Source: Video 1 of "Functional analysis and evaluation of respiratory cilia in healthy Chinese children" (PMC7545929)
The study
The authors brush the inferior nasal turbinate of healthy Chinese children and adult volunteers in Hong Kong, film strips of ciliated epithelium with high speed video microscopy, and examine samples by electron microscopy, to set reference ranges for ciliary beat frequency, beat pattern and ultrastructure.

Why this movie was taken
It is a representative recording from one subject (age and sex not given) for the beat pattern analysis. A living, unstained strip of nasal epithelium lies in medium 199 in a slide chamber on a 37 °C heated stage, seen through a ×100 interference contrast lens; there are no fluorescent markers. It is a single greyscale panel with black bars above and below. The view appears to be the side-view profile of a ciliated edge; the caption does not say so. Recordings were made at 500 frames per second and edges studied were about 50 µm long, but the file's playback rate is not stated, and no clock or scale bar is visible in the first and last frames.

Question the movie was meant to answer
How do the cilia move along the epithelial edge, and how does their movement compare from one part of the edge to another?

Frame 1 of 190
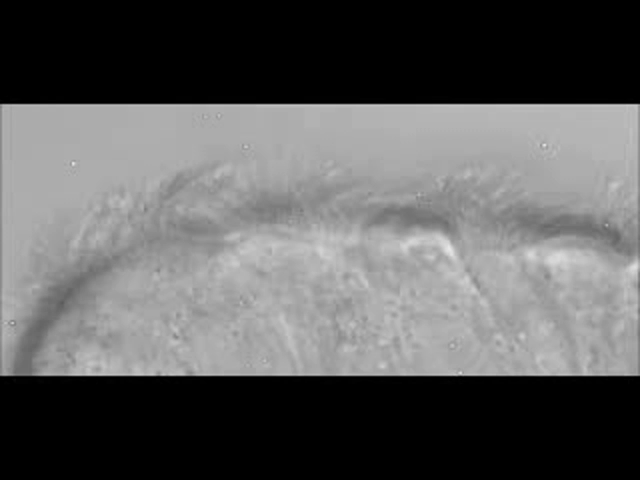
This is the mucus-clearing surface of the nose: a strip of columnar epithelial cells, seen in profile, with motile cilia projecting from their apical membranes into the medium. From other work, each ciliated cell carries roughly 200 cilia, each about 6 µm long and built on a 9+2 microtubule axoneme. ATP-driven dynein arms slide neighbouring doublets, and the axoneme's links and basal anchorage turn that sliding into bending. A fast, nearly straight effective stroke pushes fluid and mucus, then a slower, bent recovery stroke resets the cilium. Cilia coupled through the fluid normally beat slightly out of step, as metachronal waves. The recording asks whether this stroke is similar all along the edge.

The epithelium looks structurally intact here: cell apices form a continuous, gently domed border, and oblique lines beneath are probably lateral boundaries between columnar cells. Cilia cover most of this border, but their postures differ. Some bundles lean over the surface, a stretch between them stands more upright, and those on the curved shoulder arc in the same general direction as the leaning bundles. These could be different phases of one beat cycle, or fixed differences in orientation; a single frame cannot show motion, so beating and coordination remain to be tested.

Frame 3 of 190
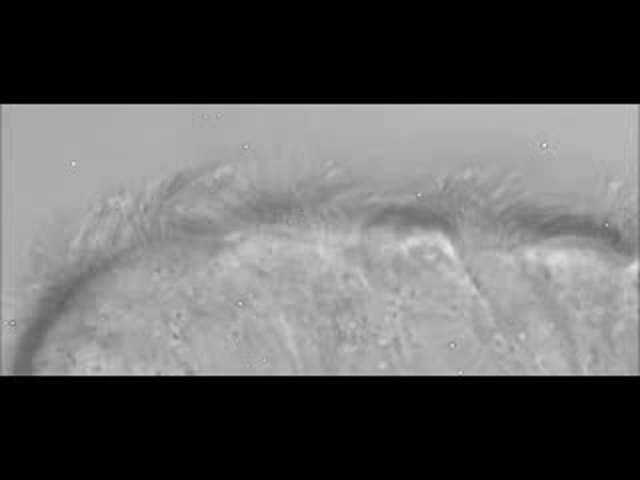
The cilia have barely moved: the leaning bundles, the more upright stretch between them and the arcing cilia on the shoulder all keep their postures, and the cell apices stay in place. Individual shafts on the shoulder look slightly crisper, but that is no more than video compression could produce, so I don't count it as a stroke.

This does not mean that the cilia are stalled. If file frames match the 500-per-second recording, only about 4 ms has passed. Healthy nasal cilia near 37 °C typically beat at about 10 Hz in other work, so that would be roughly 4% of a cycle. Bundles in slow recovery, or pausing before a stroke, would shift little in that time, whereas a bundle midway through a fast effective stroke should probably move visibly. The interval therefore cannot separate a phase difference from fixed orientation, or a brief pause from immotility.

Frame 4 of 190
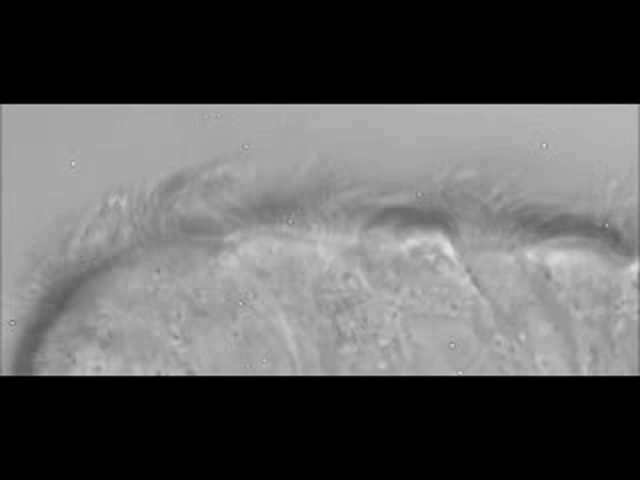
The cilia may have begun to shift over cells that hold their position, but little in this step can be credited to beating. Beside the domed cell, a bundle that showed separate slanted shafts now has a rounded, hooked outline. The formerly upright stretch and the leaning bundle nearer the shoulder also look different and have lost crisp shafts, whereas the shoulder cilia change less. The apical border and lateral boundaries stay put, so the strip has not drifted. However, the cell interiors and even the empty medium change in the same step, which beating could not cause; a refresh of the video encoding probably produced much of it.

The hooked shape would suit a bent recovery stroke driven by dynein, but one step shows neither stroke direction nor phase. If the preceding frames were held, the cilia could have reached these postures gradually, so their earlier stillness need not have been a pause.

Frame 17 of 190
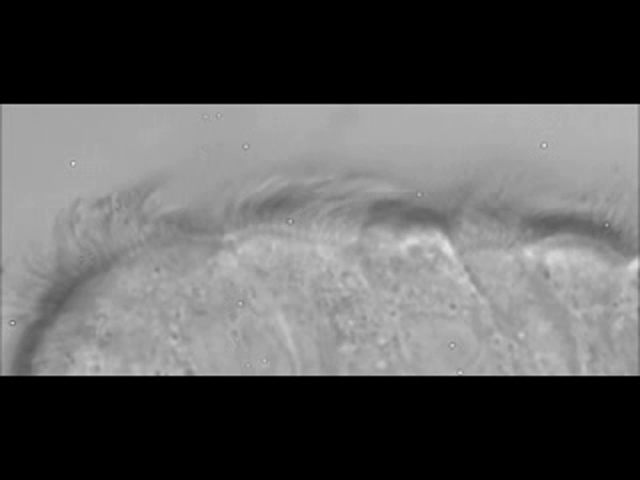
Neighbouring ciliary bundles are now moving through different parts of a beat over apices that stay nearly still, so the varied postures are at least partly phase differences rather than fixed orientations. The clearest movement is in the stretch toward the domed cell: its cilia sweep toward that cell by about frame 13, roughly 16 ms at 500 frames per second, and then lie as long parallel shafts with little further change. On the shoulder, cilia straighten outward progressively, with separate shafts appearing farther down the curve. The adjoining high, hooked bundle loses height and a gap opens beside it, leaving a low, bent bundle near the apical membrane. Cilia beyond the dome flatten.

This staggering suggests a metachronal wave, probably with erection spreading toward the shoulder, but without a full cycle I can't assign effective and recovery strokes. The interval lasts 26 ms at that rate, about a quarter to a third of a cycle at 10–12 Hz, and the posture changes build gradually within it.

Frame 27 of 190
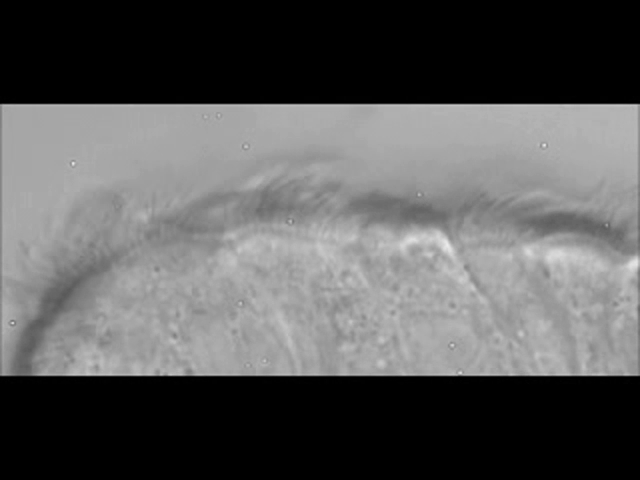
The beat pattern keeps moving toward the shoulder, supporting a metachronal wave in that direction. Between shoulder and dome, cilia that had been stretched low toward the domed cell steadily lift: their shafts steepen, their tips rise higher into the medium, and they withdraw from the dome, exposing more of the low, bent layer there. Meanwhile the tall shoulder bundle swings its tips away from the dome and loses distinct shafts, and the low gap behind it fills with slanted cilia. Beyond the dome, cilia instead bend into low arcs pointing away from the shoulder.

Cells in one strip therefore occupy different beat phases together, probably through fluid coupling that delays each neighbour slightly. The lifting is gradual, with no sudden sweep, over 20 ms if frames match the recording rate. It could be late recovery or the start of an effective stroke toward the shoulder; seeing which swing is faster and straighter would decide. Apices remain still, so the axonemes, not the strip, are moving.

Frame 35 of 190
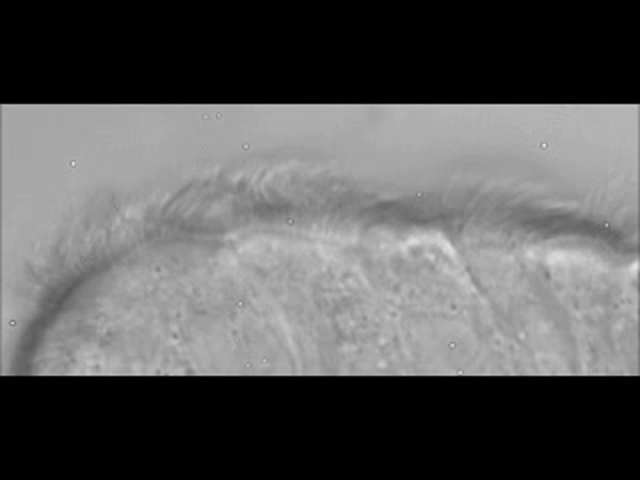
The raised, curved phase of the beat has spread another step toward the shoulder, strengthening the case for a metachronal wave in that direction. Slanted cilia filling the low gap behind the shoulder rise into a tall bundle of parallel shafts, their tips still pointing toward the domed cell. The neighbouring bundle on the dome side, already lifted, loses its straight, slanted shafts and becomes strongly curved, bulging toward the shoulder with tips trailing back toward the dome. Beyond the dome, the low arcs open into steeper shafts, so a second stretch is lifting at the same time.

The trailing tips hint that these cilia are in recovery, with bending carried along the shaft as it moves toward the shoulder; the effective stroke would then probably point toward the dome. No fast, straight sweep confirms this, and uneven compression could exaggerate the last change. The interval is 16 ms if frames match the recording rate, so only part of a typical beat.

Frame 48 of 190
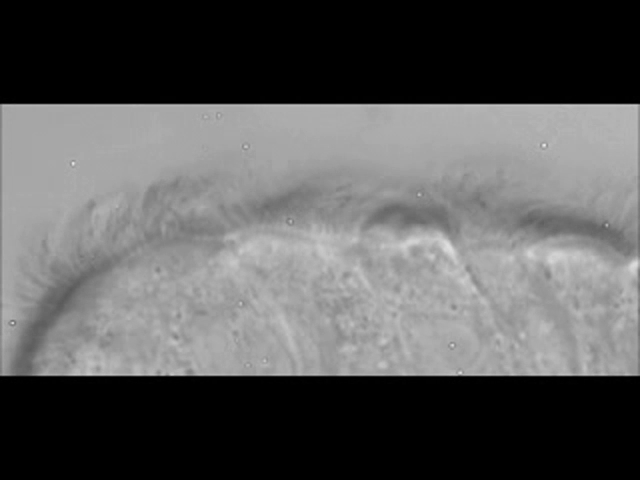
The erect, curved phase of the beat has moved another step down the shoulder, as a metachronal wave would. The tall shoulder bundle progressively swings toward the outer curve. Its shafts, slanted toward the dome before, now form a steep, rounded front with tips trailing back, much the posture its dome-side neighbour held at frame 35. Farther down, cilia rise into separate curved shafts.

Behind the front, that neighbour loses its curve and breaks into a fan of short shafts by about frame 41. Its shoulder-side cilia then lean toward the shoulder, while by about frames 46–48 those nearest the dome already slant domeward. They have probably swung past upright into the cocked position that precedes a stroke, and the dome-side ones have begun that stroke first. This fits an effective stroke toward the dome, with the wave running toward the shoulder. Over the domed cell, cilia gather into a low, hooked cap. The arrangement near frame 45 closely repeats frame 4, about 82 ms earlier at the recording rate, or near 12 Hz; another cycle is needed to confirm it.

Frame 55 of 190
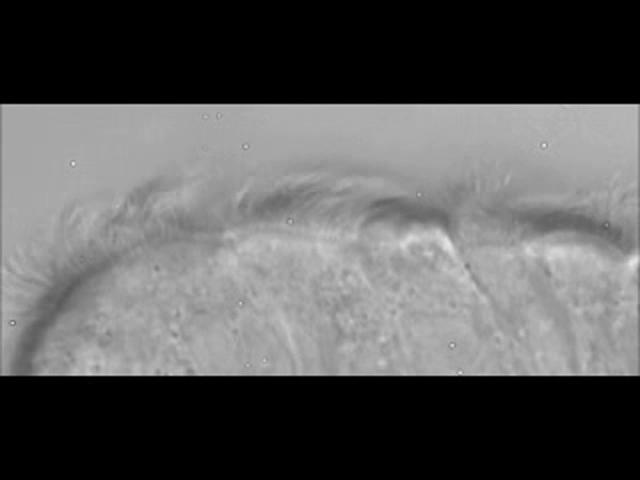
The cilia between shoulder and dome have swung over toward the dome. The slanting band and the short shafts leaning toward the shoulder give way to long, nearly parallel arcs, with a rounded front on the shoulder side and tips lying low over the dome. This recalls their stretched posture around frame 17, so these axonemes are probably starting another cycle. Shafts on the shoulder side of the stretch are the last to come over. The shoulder bundle also loses its steep front and flattens, its shafts slanting toward the dome, while cilia farther down the curve fan outward.

The swing is nearly complete by frame 52, under 14 ms at the recording rate, much shorter than the gradual lift and shoulderward return before it. It is probably the effective stroke, and with the wave moving toward the shoulder the pattern would be antiplectic. That is the commonly accepted picture for airway cilia, but waves in intact tracheae of six species ran with mucus transport instead (PMC8827335). Image updates are uneven here, so the stroke speed itself is not resolved.

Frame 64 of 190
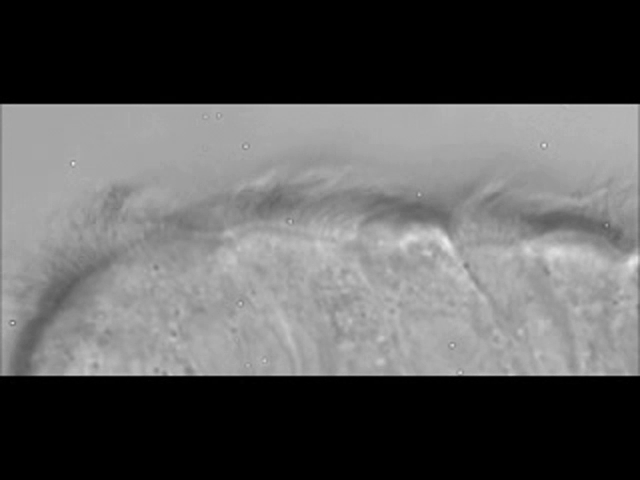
The wave has moved on gradually: the low, flattened part of the beat now reaches farther toward the shoulder, while cilia beyond the domed cell make their own swing, away from the shoulder. The arcing cilia between shoulder and dome lose their rounded front, and a low, bent layer joins them to the base of the shoulder bundle. That bundle narrows and shifts outward as a gap opens on its dome side, its tips still hooking back toward the dome. Beyond the dome, the short, nearly upright shafts beside the cell boundary lean over by about frame 59 and then lie progressively lower, their tips pointing away from the shoulder. This is the same direction as the earlier swing between shoulder and dome, but later.

The flattened cilia have probably finished a dome-directed stroke and are entering recovery, with neighbours nearer the shoulder slightly later in phase. The gap beside the shoulder bundle echoes frame 17 most closely around frame 59, 84 ms later at the recording rate, again near 12 Hz. Farther down the curve, cilia shift little and their shafts blur, so their stroke there remains unreadable.

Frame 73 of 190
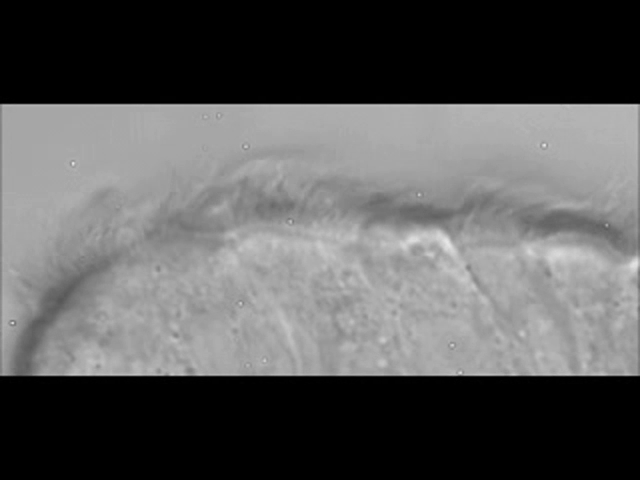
The ciliary bundles between shoulder and dome are lifting off the epithelium again, as they did at frame 27, so the beat is now repeating as a sequence and not just as a single matching posture. Their low shafts bow into a higher, rounded outline bulging toward the shoulder, with tips trailing toward the dome. Meanwhile the shoulder bundle loses its hooked tips and spreads outward along the curve, and slanted cilia fill the gap behind it. Beyond the dome, shafts that had separated beside the cell boundary round over into arcs pointing away from the shoulder.

The lift builds over several frames (about 18 ms at the recording rate), which supports recovery after a dome-directed stroke. Dynein-driven bending is probably travelling along each axoneme. Frame 27 is matched most closely around frames 67–71, 80–88 ms later, supporting about 12 Hz. Image updates are uneven here, so the apparent jump in curvature just before the end is not a reliable stroke speed.

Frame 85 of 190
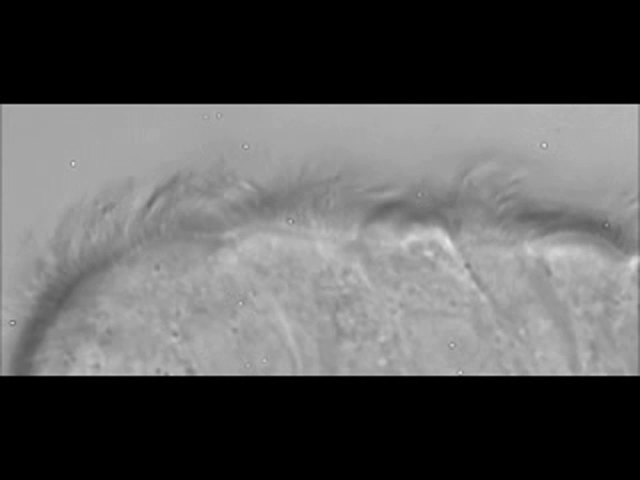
The recovery-like front has passed from the stretch between shoulder and dome to the shoulder itself, as a metachronal wave repeating its earlier course would do. The high, rounded bundle breaks up and loses height, leaving shorter shafts, some leaning toward the shoulder. Next to it, the slanted shoulder cilia steepen into a tall, curved front, while separate shafts rise farther down the curve. Beyond the dome, low arcs lift into a second hooked bundle, bulging toward the dome with tips trailing away from the shoulder, so two parts of the strip carry a similar phase at once.

The shafts leaning shoulderward are probably at the end of recovery, poised for a dome-directed stroke. Nearest the dome a few shafts already slant domeward by frames 84–85, so that stroke is probably just starting there. Frame 48 is matched most closely at frame 84 between shoulder and dome and at frame 88 on the upper shoulder, suggesting roughly 12–14 Hz at the recording rate; coarse posture matching and uneven frame updates prevent a tighter estimate.

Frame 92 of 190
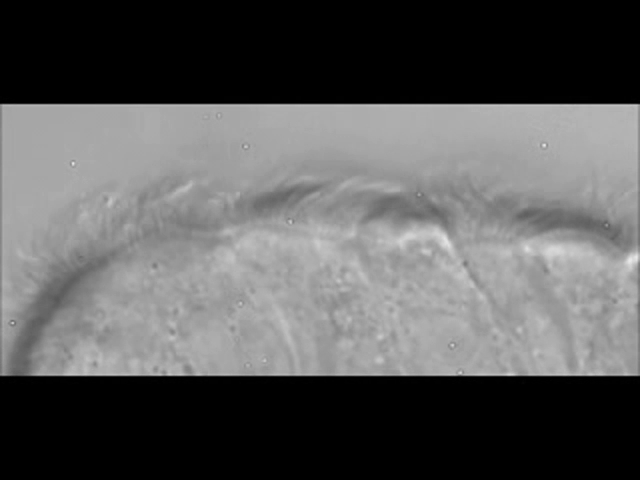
The cilia between shoulder and dome swing toward the dome again, and this time the movement is spread across several frames. The short, shoulder-leaning shafts first give way to a slanted band, then to long, parallel arcs with a rounded front on the shoulder side and tips over the dome. A compression refresh alone could not produce such a graded sequence. It takes about 14 ms at the recording rate, against roughly 35 ms for the shoulderward return before it, so it is probably the effective stroke. Individual cilia still can't be followed through it, and some of the flattening could already be early recovery.

The whole strip also shifts toward the shoulder as one body, by a few percent of the ciliary height. That could be recoil from a stroke directed the other way, although vibration of the specimen would look similar.

The shoulder cilia briefly show separate, steep shafts, then lose their tall front, while the hooked bundle beyond the dome collapses into shorter shafts. The swing follows the previous one by about 36–40 frames, in keeping with 12–14 Hz.

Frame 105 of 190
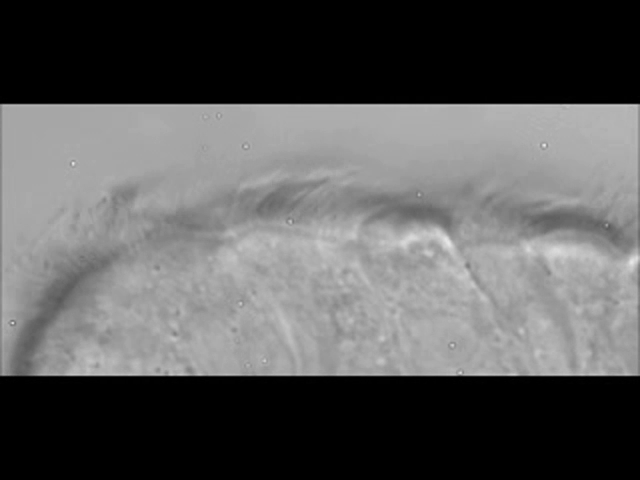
The beat is passing down the shoulder while the stretch between shoulder and dome, which swung first, begins recovery. There, the long arcs stay low over the dome, then gather into a higher bundle and withdraw from it over the last few frames. On the upper shoulder, tips draw together into a hook pointing toward the dome as the space behind them empties to a low, bent layer. Farther down, shafts stand out from the curve by frame 99, then tilt toward the dome by frame 105. This is probably the same dome-directed swing arriving later, supporting antiplectic metachrony, although the shafts blur too much to follow individually.

For about 20 ms at the recording rate the arcs between shoulder and dome hardly move, so a hold separates the swing from the return. Beyond the dome, shafts re-emerge leaning away from the shoulder. The emptied shoulder gap echoes frame 64, about 41–43 frames earlier, consistent with about 12 Hz.

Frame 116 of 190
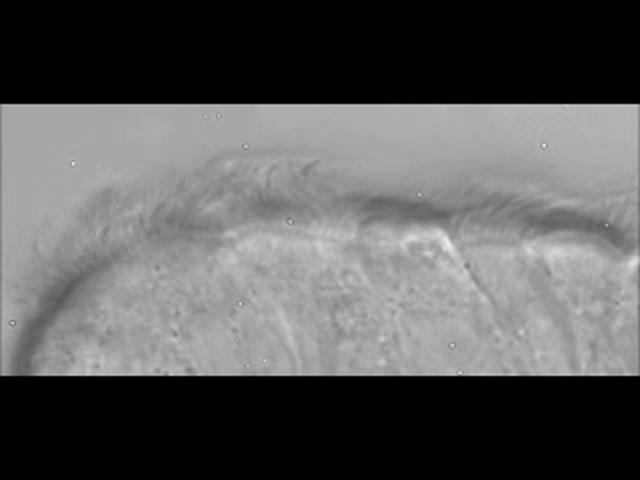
The cilia between shoulder and dome are going through recovery again: over about 22 ms at the recording rate, they lift gradually from low, dome-leaning shafts into a tall, rounded bundle. Midway, the bundle's shoulder-side edge is nearly upright at its base while the upper shafts still bend toward the dome. By the end, separate tips project from the top, most still curved domeward. A dynein-driven bend travelling up the axonemes would probably produce this, drawing the base upright before the tip follows.

The next cilia toward the shoulder follow, with slanted shafts filling the emptied gap, while the upper shoulder bundle loses its hook and spreads outward. Beyond the dome, shafts lengthen into arcs leaning away from the shoulder, so both stretches point the same way, which suggests a shared beat axis despite different phases. The whole arrangement resembles frame 73, 38–43 frames after it, supporting roughly 12–13 Hz. Over the dome itself the low layer changes little, and its stroke remains unreadable.

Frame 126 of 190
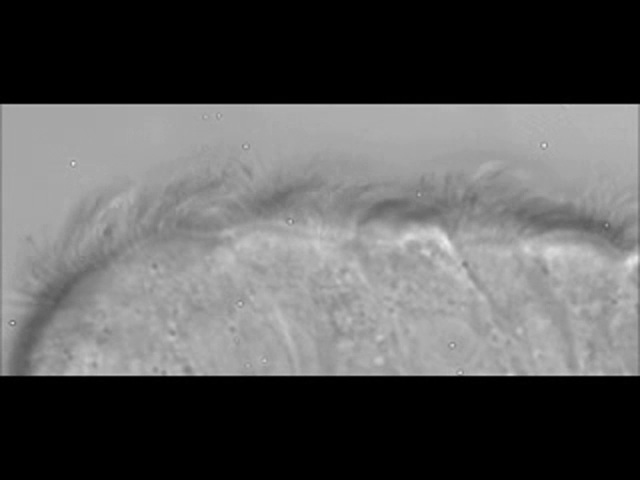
The cilia between shoulder and dome finish recovery and appear to start another stroke toward the dome. Their tall, rounded bundle first breaks up and loses height, leaving a fan of short, nearly upright shafts. By frame 126 the fan gives way to a band slanting toward the dome, the opening posture of the swing toward frame 92. This turn from upright to domeward takes only about 4 ms at the recording rate, but neighbouring frames update unevenly, so I trust the order more than the speed. The short shafts are probably cilia cocked back toward the shoulder or partly foreshortened; the side view can't tell which.

The shoulder follows with a delay, its slanted cilia steepening into a tall front of long shafts still bent domeward, while cilia farther down splay outward. Beyond the dome, arcs lift into a hooked bundle and short, steep shafts appear beside the cell boundary. Frame 85 is matched most closely at frames 122–125, 37–40 frames later, supporting about 12–14 Hz, with the same phase order along the strip.

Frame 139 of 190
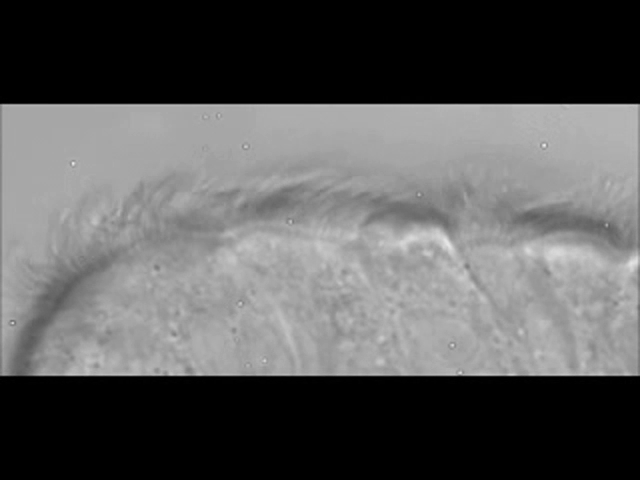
The cilia between shoulder and dome complete their dome-directed swing and then stay low, while the shoulder reaches the end of recovery behind them. The slanting band lengthens into parallel arcs over the dome by about frames 130–133, some 8–14 ms at the recording rate after the band formed. The arcs then mostly hold that low, stretched posture, joining into a nearly continuous layer by frame 139. A fast swing followed by little movement suits an effective stroke and then a brief rest; isolated mouse tracheal cilia also pause between beats (PMC11312401). Slow early recovery would look similar.

On the shoulder, the tall front breaks up into short, steeper shafts, the change its dome-side neighbour went through before frame 126. Nearer that neighbour, upper-shoulder tips gather into a domeward curve, so the stroke is probably spreading down the shoulder, again as in antiplectic metachrony. Beyond the dome, the hooked bundle collapses and short, nearly upright shafts appear beside the cell boundary, probably the turn between recovery and stroke there.

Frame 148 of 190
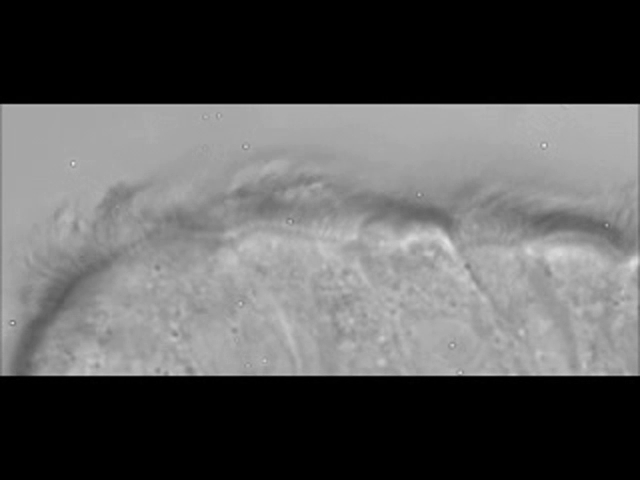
The stroke has now moved onto the upper shoulder while the stretch between shoulder and dome begins recovery, as in earlier cycles. The upper-shoulder cilia lean steadily over from short, steep shafts into a domeward band, and by frame 147 their tips have gathered into a dense hook, with only a low layer left behind it. Farther down the curve, separate shafts stand out around frame 145, so those cilia are probably still later in phase. Between shoulder and dome, the arcs keep their low posture until about frame 145, then lift into a higher, rounded bundle.

Beyond the dome, the short, upright shafts swing into arcs pointing away from the shoulder. This supports reading their upright posture at frame 139 as the turn into a stroke, along the same axis as the other cilia.

The shoulder hook resembles those at frames 64 and 105, so two cycles span about 84 frames: roughly 12 Hz at the recording rate. The last step in the hook is abrupt, so I don't use it for stroke speed.

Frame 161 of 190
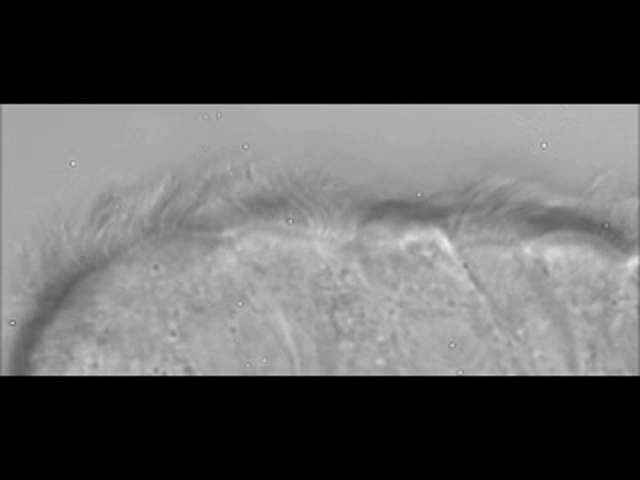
The cilia between shoulder and dome carry their recovery through to the cocked position, but not all at once, so the wave is now visible within this one stretch. The rounded bundle first rises, its tips trailing toward the dome. By frame 159 it has broken up, and by frame 161 the cilia nearest the dome lean toward the shoulder while their shoulder-side neighbours still slant domeward, so the two sets converge. This fits antiplectic metachrony, in which cilia typically crowd together during recovery and spread apart during the stroke. It also makes foreshortening alone a less likely explanation for the short shafts seen around frame 126.

On the shoulder, the hook loosens and long, slanted shafts fill the gap behind it, as recovery reaches those cilia later. Beyond the dome, the arcs steepen, then round over again. The converging posture resembles frame 85, probably two cycles earlier, giving about 13 Hz at the recording rate.

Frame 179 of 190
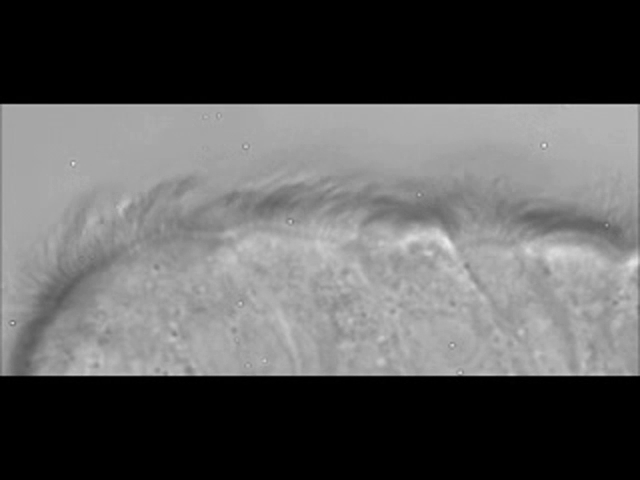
The cilia between shoulder and dome make another dome-directed stroke and then settle low, with the upper shoulder following. Their converging shafts pass through a brief upright fan around frame 164, slant domeward by frame 167 and form long arcs reaching over the dome by about frame 173. They then change little, again suggesting a fast swing followed by rest or slow early recovery. The swing takes roughly 12–18 ms at the recording rate.

The upper-shoulder shafts lean domeward more gradually, lying lower by frame 179 as a gap begins to open behind them. Beyond the dome, the rounded bundle breaks up, and short, upright shafts appear beside the cell boundary around frame 176, about 24 ms after their equivalent nearer the shoulder; fluid coupling could maintain this offset, but similar beat rates alone could preserve it for a few cycles. The arrangement resembles frame 139, 40 frames earlier, supporting about 12–13 Hz and the same order of beating along the edge.

